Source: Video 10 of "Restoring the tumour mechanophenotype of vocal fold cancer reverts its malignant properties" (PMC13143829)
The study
The authors compare patient-derived vocal fold cancer cell lines from an early (T1, mobile vocal fold) and an advanced (T3, immobile vocal fold) tumour, and test how the cells respond to the stiffness and coating of their substrate and to mechanical stimulation.

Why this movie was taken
It is one of a set filming T1 or T3 cells, seeded as single cells, on soft hydrogel, stiffer hydrogel or plastic, with different matrix coatings. Here T3 cells (line UT-SCC-103) are on a 50-kPa hydrogel coated with growth-factor-reduced Matrigel (mainly laminin and collagen IV). No drug treatment is mentioned. The images are greyscale, transmitted-light views from an Incucyte ZOOM, with no fluorescent marker described; single panel, ×10 magnification, one image every 2 h for 116 h according to the caption. The methods say the medium was changed every second day. No clock or scale bar is visible in the two frames checked.

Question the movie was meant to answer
How do the number, shape and spreading of T3 cells change over several days on this substrate?

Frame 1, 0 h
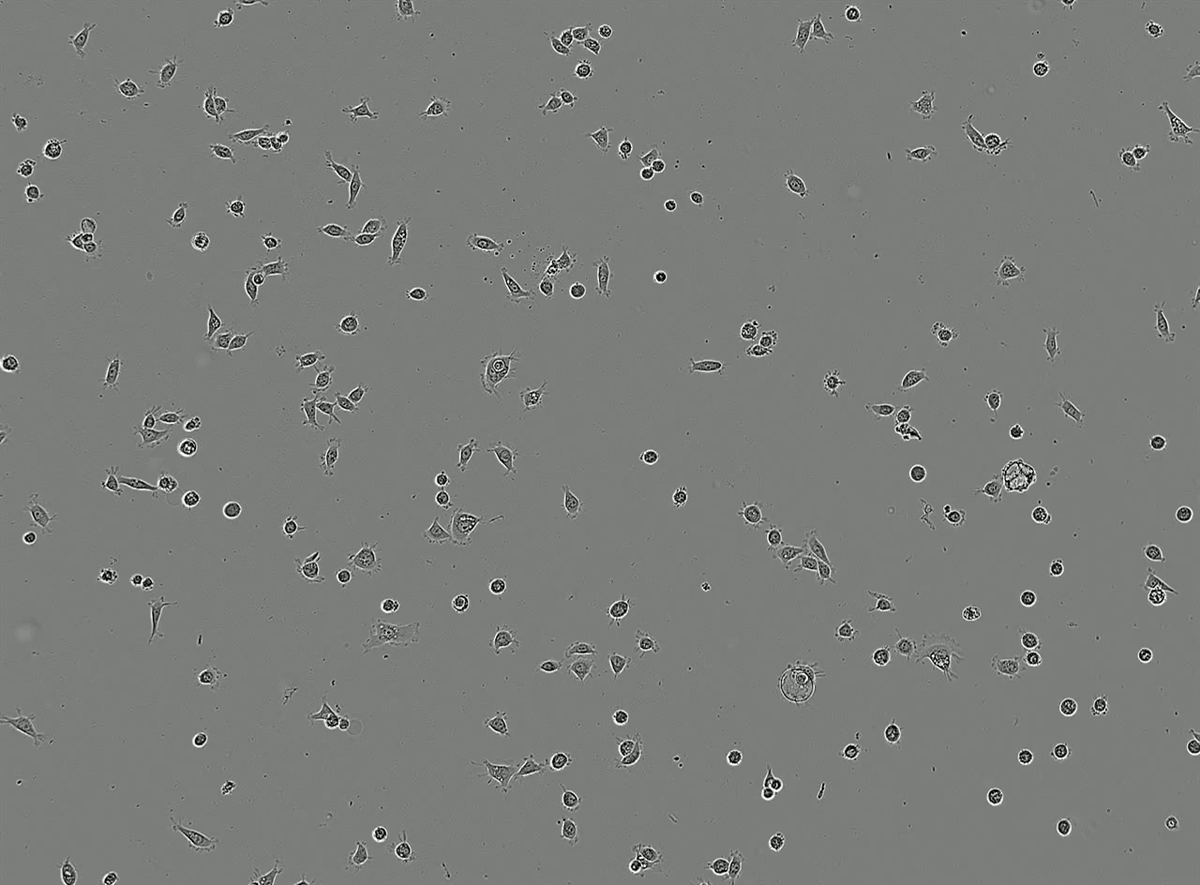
These are T3 vocal fold carcinoma cells, taken from a tumour that had immobilised the fold and now seeded as single cells on a stiff 50-kPa gel carrying basement-membrane proteins. In other epithelial cells, integrins such as α3β1 and α6β4 bind laminin, and α1β1 and α2β1 bind collagen IV. The β1 integrins couple to actin, whereas α6β4 prefers laminin-332 and anchors keratin filaments through plectin (PMC4544487). A stiff substrate lets actomyosin build tension on actin-linked adhesions and flatten the cell, which generally favours spreading and cell-cycle entry. Cadherin contacts can then join neighbours into sheets. The movie asks how far attachment, spreading and proliferation go over about five days on this surface.

At this point the population is sparse and mixed. Many cells are round and bright-edged, so they are thick and barely spread; they may still be attaching or may have let go, and some could be dying or in mitosis. Others bristle with short spikes, probably filopodia probing the matrix, while a further group has flattened into spindle or polygonal shapes, so adhesion is already under way. Most cells are single or touch only a few neighbours, with no continuous sheet. A few are much larger, some apparently vacuolated, and could be polyploid or stressed. Scattered fragments suggest that some cells did not survive plating.

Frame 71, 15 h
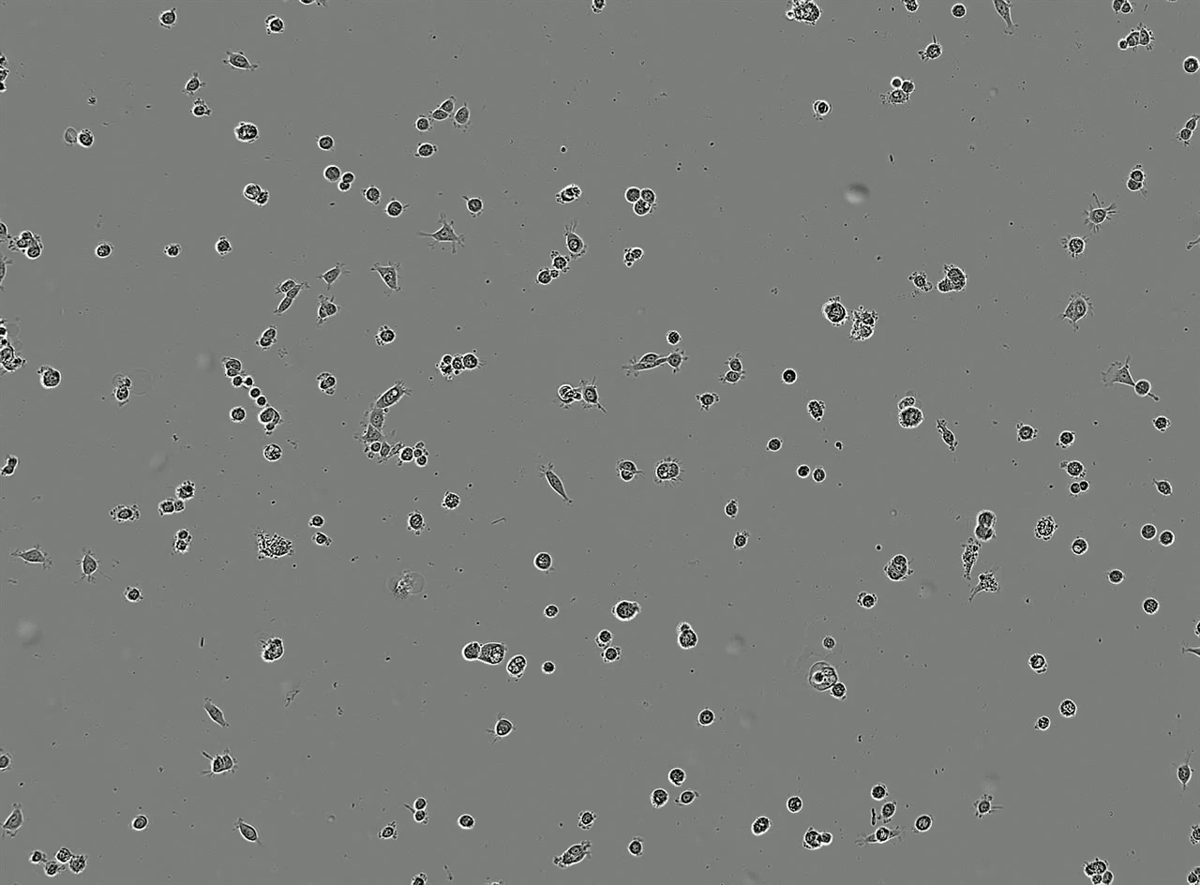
The T3 cells start out very mobile, then round up, clump and slow down instead of settling into a spread layer. Between 0 and 2 h about 85% of them leave their places by roughly a cell width or more, in no common direction, while fixed debris stays put; by 13–15 h only about 40% do so in the same time. Crawling by the many spiky and spindle-shaped cells would explain this better than one current, although loose rolling could add to it. Over the same hours flattened cells become fewer, compact spheres, pairs and small grape-like clusters more common, and separate bodies fall by about a tenth. Adhesion is probably too weak or short-lived to hold actomyosin tension despite the stiff gel, letting cortical contraction and cell–cell cohesion win, although general stress could look similar.

Some cells fail. One short chain of rounded cells becomes a cloud of granules between 6 and 8 h, which fits death. A large vacuolated cell swells into balloon-like blebs at 4–6 h and shrinks inside a faint halo, but it is still an intact body at 15 h, so this shows injury rather than certain death. Any division, possibly behind some pairs, cannot be told from cells meeting.

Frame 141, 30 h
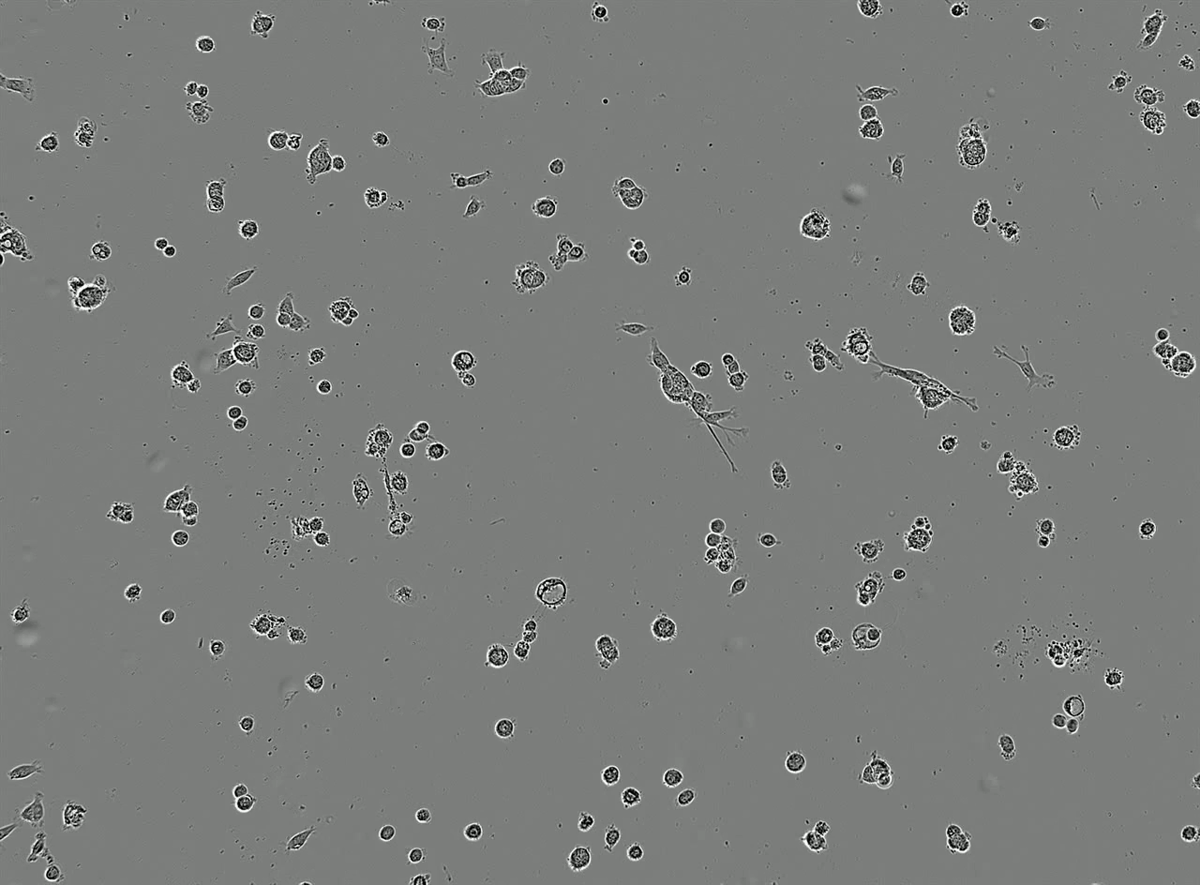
The T3 population is still consolidating into clumps and losing cells, but some groups now pull hard on this surface in short bursts. A spiky group near the right edge sends out long, branched processes at 19 h and is a knot again by 21 h. An upper group opens into a multicellular strand at 23–25 h and is a compact clump by 27 h. A central clump, still rounded at 25 h, draws out into a strand by 27 h and bears a long, straight process at 30 h. Each needs firm anchorage and tension, so adhesion is not uniformly weak; grip varies between cells and over time. Meanwhile singles and pairs meet and stick, probably through cell–cell adhesion, so separate bodies fall from about 130 to just under 120 and more of them are large and lumpy.

Several cells break into clouds of granules, some within a single 2-h step (for example by 17, 21 and 23 h), and their debris lingers to 30 h, most consistent with death and fragmentation. What is probably the vacuolated cell that blebbed on the first day persists with a rounded body inside, perhaps an engulfed neighbour, though stress swelling could look similar. A second vacuolated cell is spread as a spindle at 27 h and round at 30 h. Cell number is hard to judge because merging hides cells.

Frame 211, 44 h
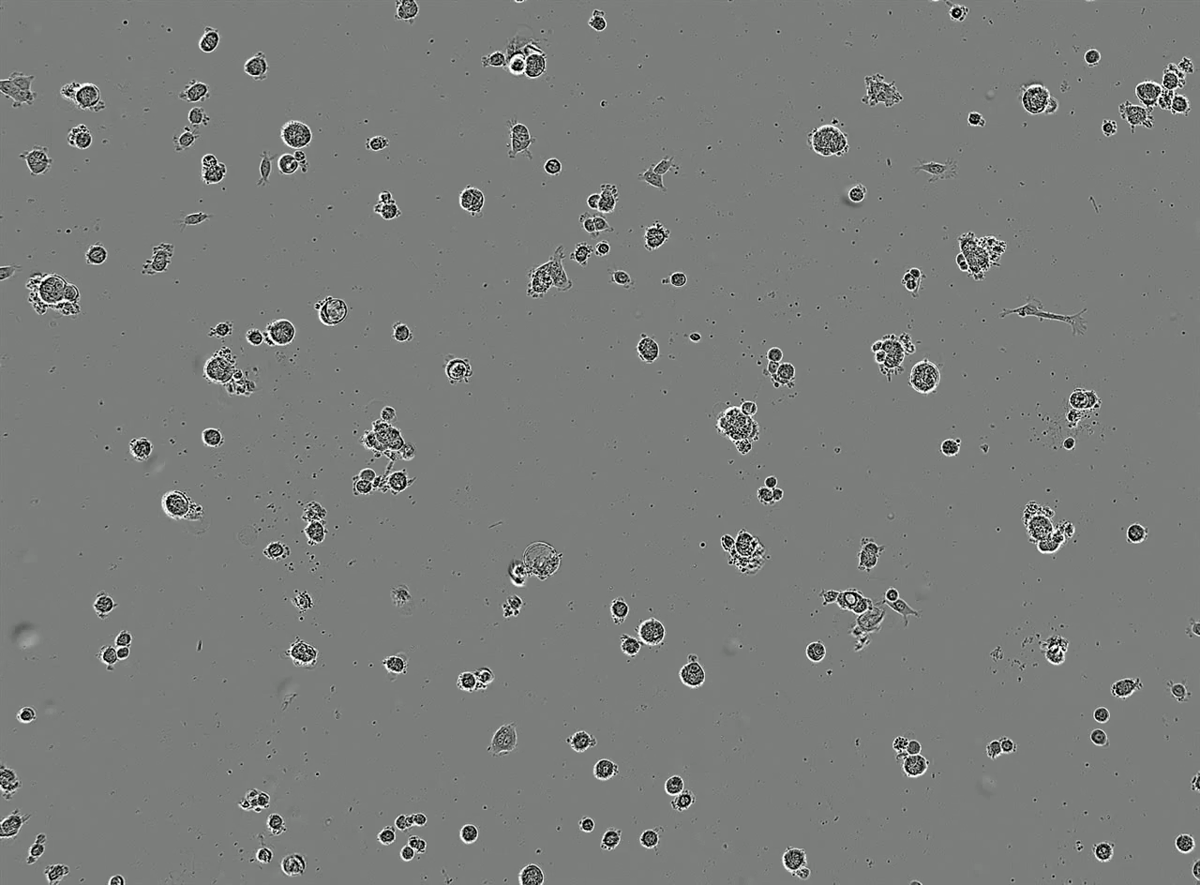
Most T3 cells can generate tension on this surface but do not hold their grip, so spreading keeps giving way to compaction. One stretched group loses its elongated form by 32 h, and the central strand pulls into a compact clump by 34 h. A nearby spindle cell with a long, thin process shortens by 36–37 h, then is no longer recognisable. Contractility probably outlasts adhesion, so cells recoil when their anchors release. One isolated, branched cell changes shape repeatedly: it draws in by 40 h, is a small lobed body at 42 h and is stretched out again at 44 h. That sequence could be recoil and re-spreading, or rounding for division.

Grip can last, however. A round cell in the lower part of the field spreads by 32 h with fine fibres around it, flattens into an almond shape and stays put until 44 h.

Clumps persist and gather neighbours, some becoming dense, rounded aggregates, probably through cell–cell adhesion, and separate bodies fall to about 100. The vacuolated cell with an apparent inclusion loses its round outline from about 38 h and ends within a partly spread cluster; its fate is unclear. Granular bodies beside other cells suggest continued death. Merging obscures cell number.

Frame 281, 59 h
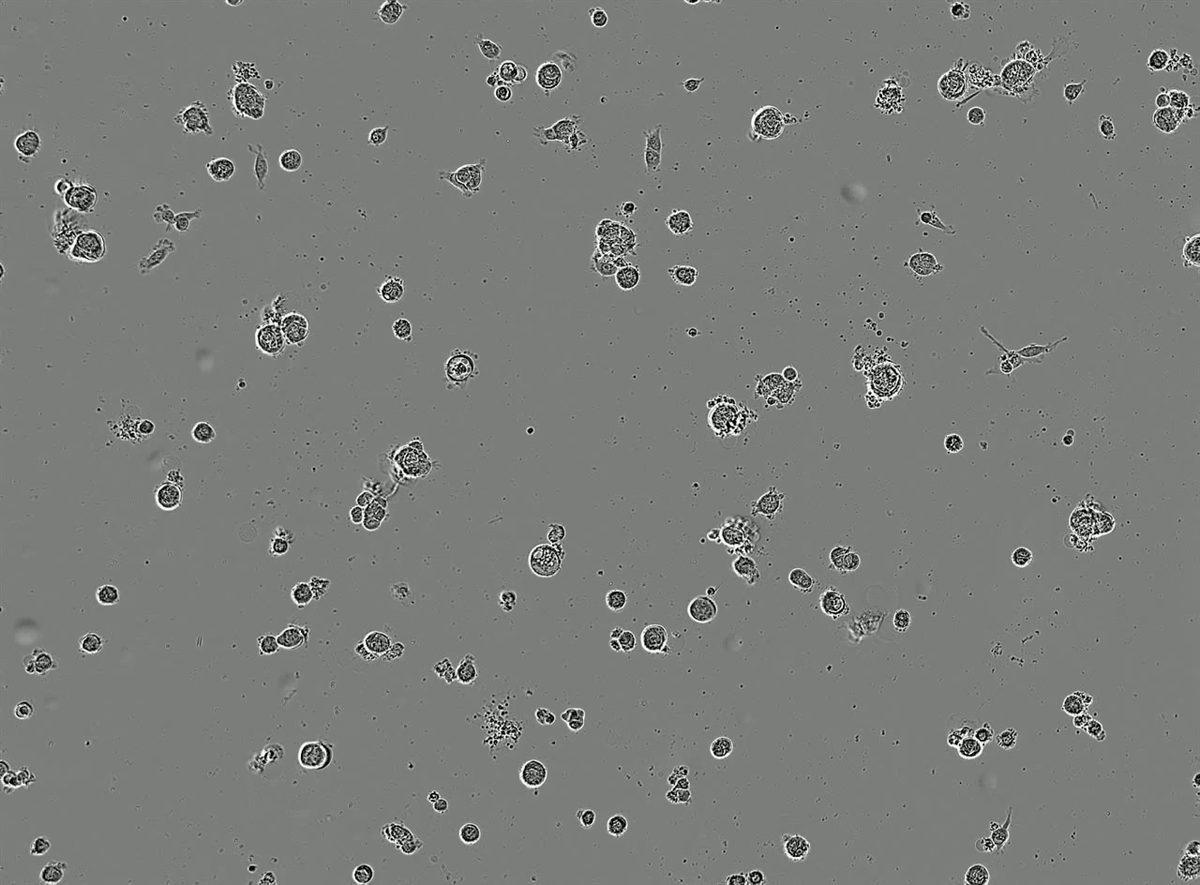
The T3 population keeps compacting and losing cells, with grip varying from cell to cell. Where the isolated branched cell stood, two separate spread cells are present at 46 h; they join end to end at 48 h, part at 50 h and go on changing shape to 59 h. The lobed stage at 42 h makes division plausible, though a cell from the clump nearby could have joined. One clump stretches into a long strand at about 50 h and is compact by 53 h, while a small upper spindle stays anchored throughout.

Death takes clear form. The flattened cell that had held its place since 32 h rounds into a cluster of blebs at 46 h and is a field of granules by 49 h, which stays put. Blebbing and break-up within about 4 h suggest apoptosis, unproven without a marker, and here poor spreading did not come first. The vacuolated cell with the inclusion, partly spread at 46 h, is a pale, crumpled remnant by 53 h. A second vacuolated body, broad and lobed until about 51 h, draws into a sphere packed with small vacuoles. Part of a two-lobed body also turns granular by 57 h.

Neighbouring aggregates become linked by granular material and touch by 59 h, but are still two distinct spheres. Net growth is not evident, although merging hides cells.

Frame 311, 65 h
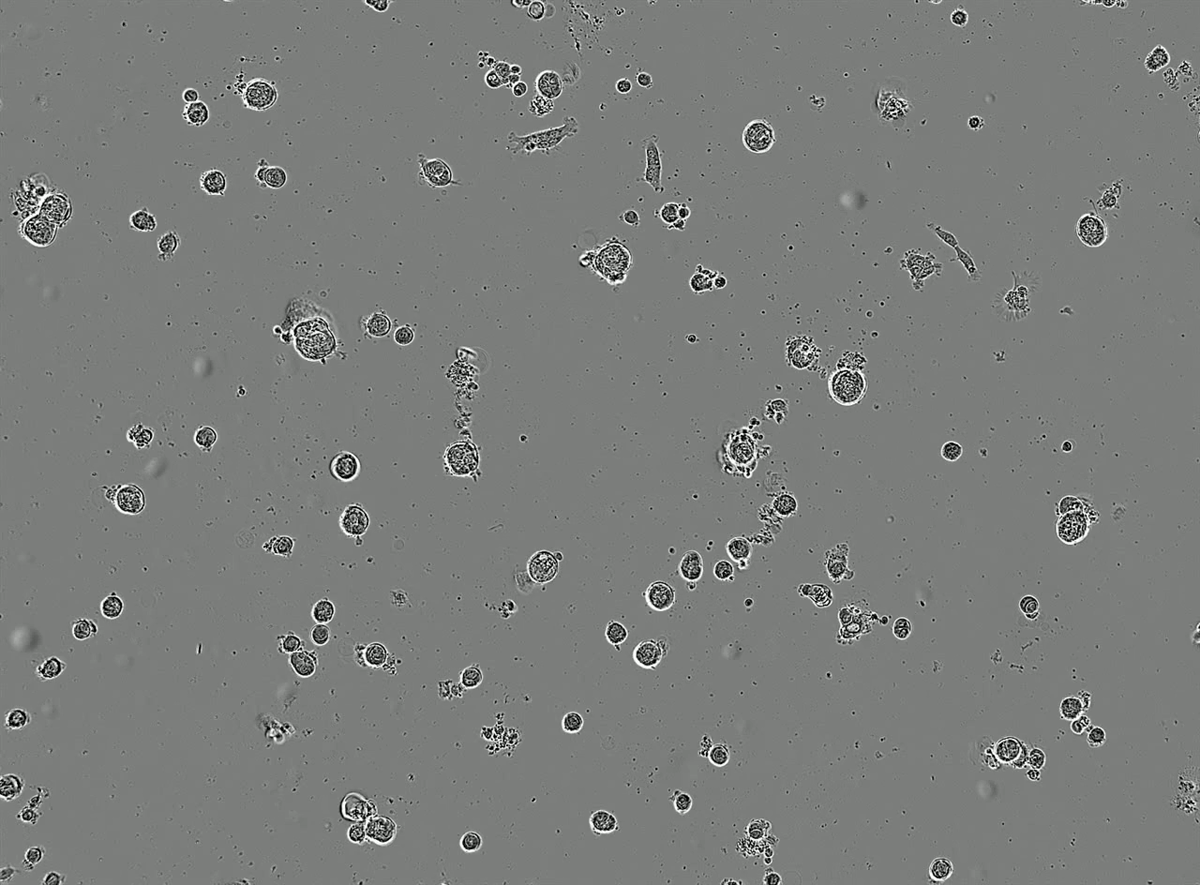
The T3 aggregates now behave like cohesive droplets: some fuse rather than just dock. Two touching spheres in the left half press together by 61 h and form one rounded mass by 65 h, with a pale, granular cap on one side, probably dead or dying cells left outside the compact core. A second pair, further left, meets by 61 h but stays two-lobed. Cell–cell adhesion and cortical tension would explain this rounding.

Grip remains unstable. Two spread cells beside the second pair round up by 63 h, and the nearby spindle has also lost its shape by 65 h. A spindle at upper right already shows a cleft at 61 h and is two cells joined end to end by 65 h, a possible division, though a neighbour may have joined it. Granules lie where a cell had stretched beside an aggregate, suggesting continuing death.

Between 63 and 65 h unusually many bodies change place, and an upper-right aggregate with its long process and attached neighbour leaves its position altogether. The T3 cells on the companion collagen–fibronectin gel are disturbed at the same step, so handling, perhaps a medium change, is likely; not every loss of shape or position here is recoil. It also shows how weakly many aggregates are held. Net growth is not evident.

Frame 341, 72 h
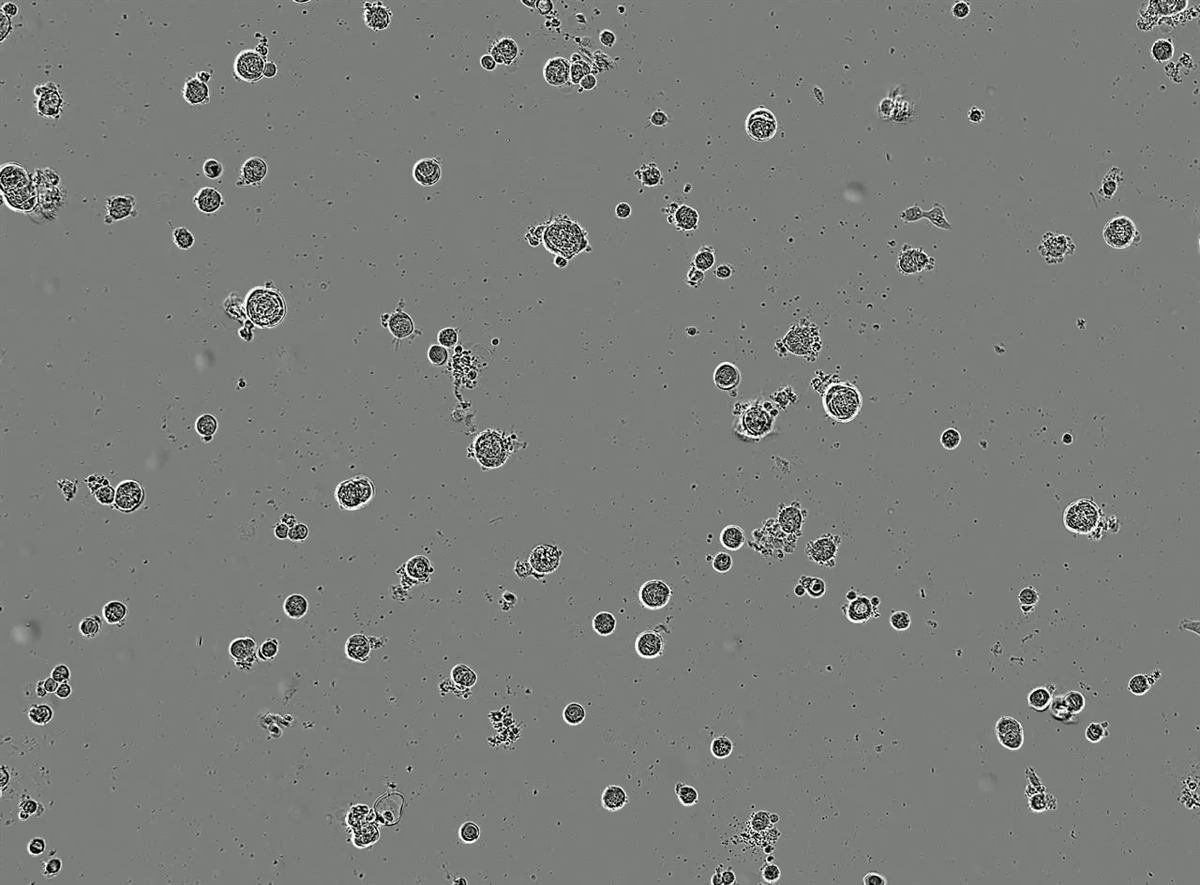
The T3 aggregates keep merging, and one pair now shows the sequence. Two separate spheres left of centre touch by 67 h, stay two-lobed at 70 h and form a single oval mass by 72 h. The two-lobed body near the right margin also rounds into one sphere with granular material outside. The lag after docking suggests that contacts must strengthen and cortices rearrange before tension can round the mass, as in other cohesive cell aggregates.

Spreading becomes rarer still. One upper spindle rounds up by 67 h and the larger one is no longer spread by 70 h. A lower clump stretches out a strand at 70 h but recoils by 72 h, so traction remains possible but brief. The end-to-end pair stays joined and shortens, leaving division or neighbour contact unresolved.

Beside the lower-left cluster, a bright vacuolated body becomes a thin, nearly empty shell, probably by rupture. Net growth is still not evident.

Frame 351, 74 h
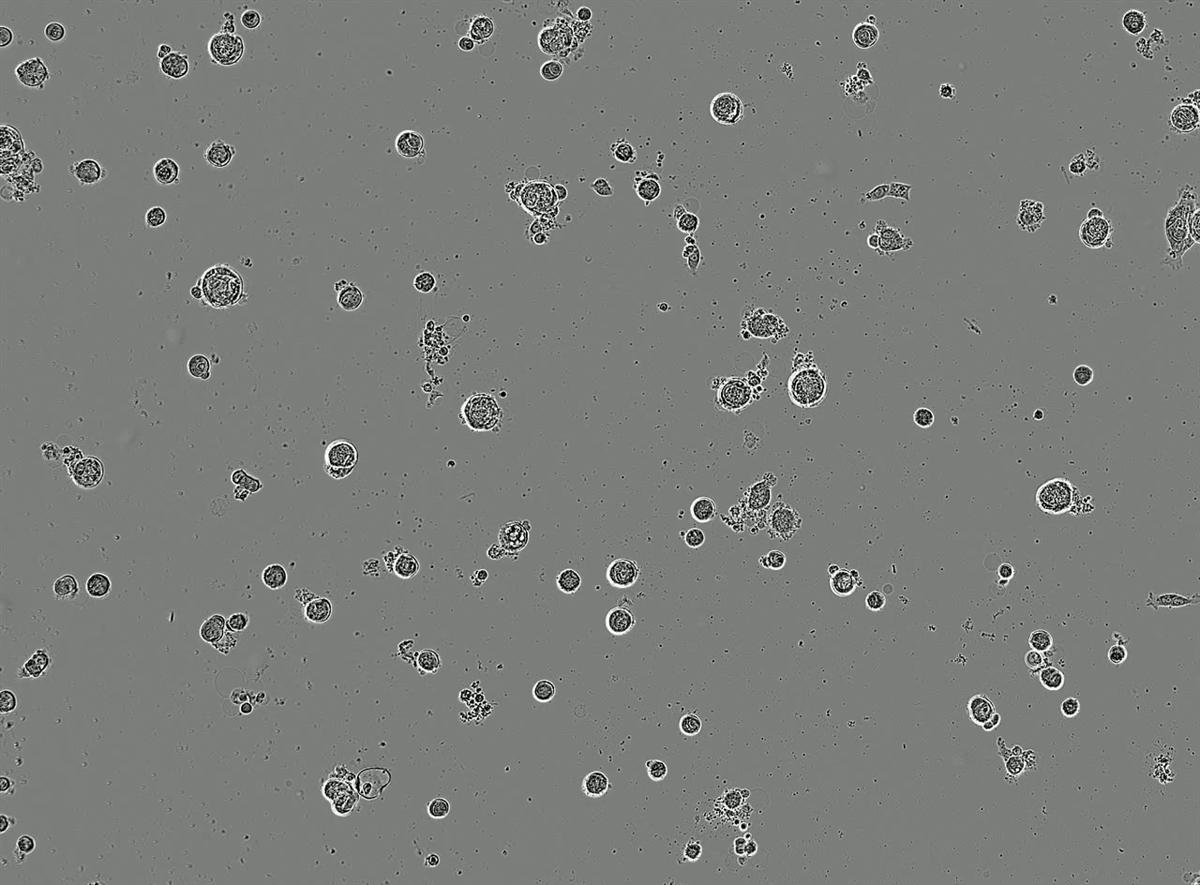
The T3 aggregates keep compacting over these 2 h. A grape-like group of small cells near the left edge is now one oblong lump. Two round cells of a trio at mid-left form a continuous dumbbell. The oval mass I described at 72 h has become a sphere with a granular crescent outside it, again suggesting that cohesive cells exclude damaged ones. A small sphere that touched a larger one at mid-left is no longer separate, but granules lie in its place, so it may have died rather than fused.

The whole field is displaced by about a cell width, debris included, so this common shift is not migration. Relative to the debris, cells change place no more than in other 2-h steps, which gives no sign of flow. The shift cuts off part of the aggregate at the left edge, whose pale debris still lies beside it. The largest whole aggregate on the left has lost its pale attached material, perhaps shed or drawn in.

Spreading has not been abandoned: a round cell near the upper-centre aggregate turns angular. The shift also exposes a large, flattened group and a spindle at the right margin, so my "rarer still" depended partly on the area sampled. The ruptured shell persists, and net growth remains unseen.

